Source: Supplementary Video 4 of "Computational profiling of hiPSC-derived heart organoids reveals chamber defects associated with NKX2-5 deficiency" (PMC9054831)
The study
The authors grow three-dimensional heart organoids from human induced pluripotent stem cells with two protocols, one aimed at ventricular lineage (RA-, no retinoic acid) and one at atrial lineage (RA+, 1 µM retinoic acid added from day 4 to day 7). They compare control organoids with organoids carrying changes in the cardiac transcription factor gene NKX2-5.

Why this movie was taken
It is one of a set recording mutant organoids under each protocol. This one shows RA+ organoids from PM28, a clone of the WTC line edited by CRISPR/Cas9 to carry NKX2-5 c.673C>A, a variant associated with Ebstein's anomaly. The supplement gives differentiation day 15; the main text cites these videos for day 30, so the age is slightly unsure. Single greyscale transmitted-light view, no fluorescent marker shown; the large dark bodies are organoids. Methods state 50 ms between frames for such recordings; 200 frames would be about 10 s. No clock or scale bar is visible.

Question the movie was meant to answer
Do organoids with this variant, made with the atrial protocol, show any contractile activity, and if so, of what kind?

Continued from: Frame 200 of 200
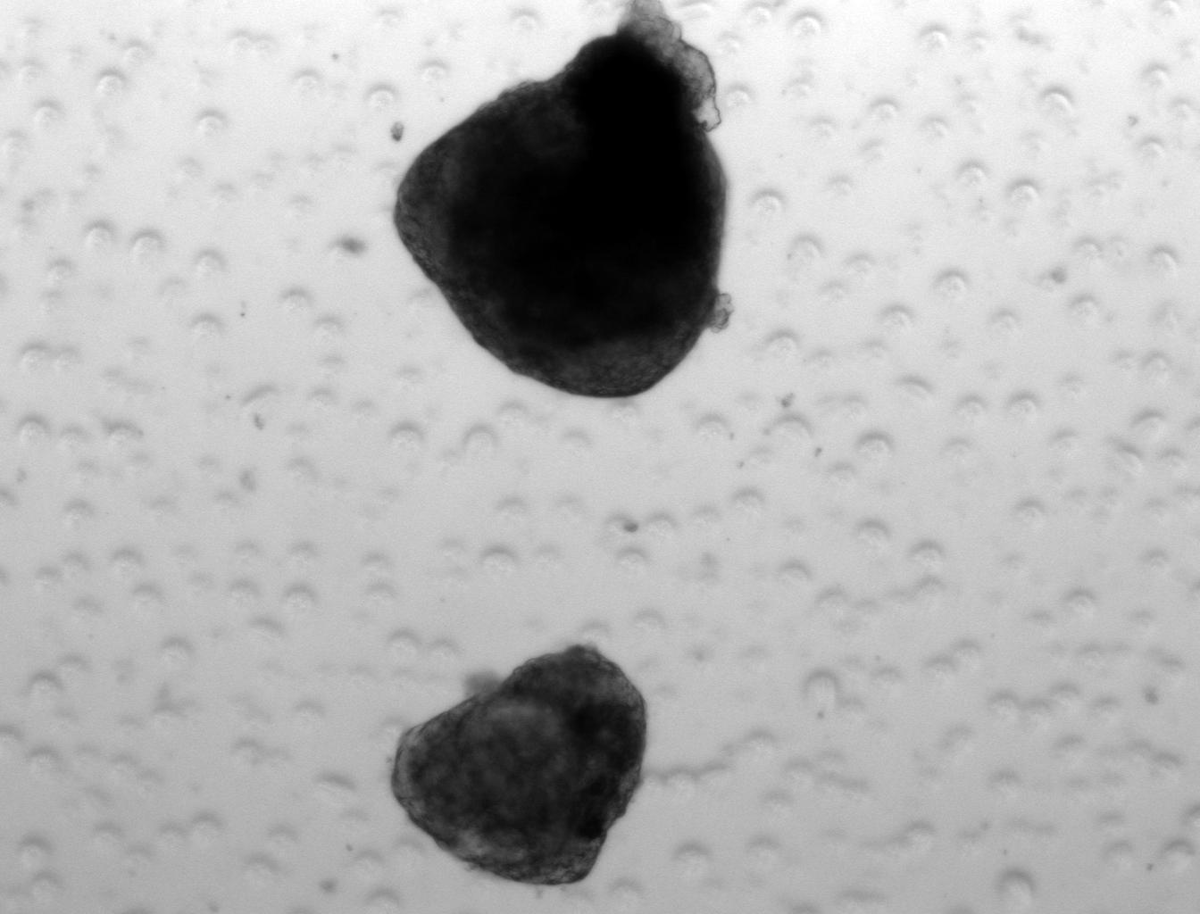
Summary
In a working heart organoid, pacemaker-like cells fire spontaneously and gap junctions spread the action potential. Calcium release then makes sarcomeres shorten together, and calcium removal lets the tissue recoil. Both NKX2-5-variant organoids showed this cycle throughout the movie of about 10 s.

Both were at rest at the start and first contracted at about 0.4 s (frame 9). The larger one then beat 12 times, with its tapered end drawn in near frames 9, 25, 42, 56, 71, 87, 103, 120, 137, 154, 170 and 186, and it began a thirteenth beat in the last frame. Its mean interval is 0.80 s, about 75 per minute at the stated frame rate, lengthening slightly from about 0.77 s to 0.84 s. The smaller one beat 15 times, from frame 9 to frame 192, every 0.65 s or about 92 per minute, with almost no variation. The two rhythms drift in and out of step, so the tissues are paced independently. Each visible twitch lasts roughly 200 ms, and both tissues return to rest after every beat.

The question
Yes: these organoids contract spontaneously, regularly and repeatedly. The contractions are brief and small. The larger tissue's tapered end moves by about 1% of its length and its bottom rim barely moves; in the smaller tissue a dense patch beside the paler rounded region moves most. Loose particles drift and sway, but not in time with the beats, and fixed marks on the dish hold still, so flow or stage movement does not explain them.

The kymograph misses this because its line lies between the organoids and mainly records a drifting particle. The interval depends on the stated 50 ms per frame, and force or movement inside the opaque core cannot be read. Without unedited organoids recorded in the same way, neither the rate nor the small amplitude can be attributed to the variant. Brief twitches do not show atrial identity either: in engineered heart tissue paced at 3 Hz, time to peak was about 80 ms after retinoic acid and 110 ms without it [PMC6294072], a difference this frame rate cannot resolve.

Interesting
In the larger organoid the outgrowth side moves first and the tapered end follows by about 60 ms on every beat. Excitation may start near the outgrowths and spread, or contraction there may come first for mechanical reasons. I am confident of the order, less so of the cause. Voltage or calcium imaging across the tissue would separate these.

The translucent outgrowths are tugged toward the body at each beat and then slide back. They may be soft, non-muscle tissue, perhaps epithelial, pulled by neighbouring muscle; this is a guess. Staining for epithelial markers and troponin would test it.

The two organoids share a dish and genotype but beat at different rates, so variation between organoids must be measured before any effect of the variant is claimed. Human cardiomyocytes lacking NKX2-5 altogether contract asynchronously and weakly, at a near-normal basal rate [PMC5893543]. The consistent order of movement in the larger organoid gives no sign of gross asynchrony, but this is a different genetic change and surface motion is a coarse test. Calcium imaging beside unedited WTC organoids would show whether coupling or calcium release is mildly impaired.

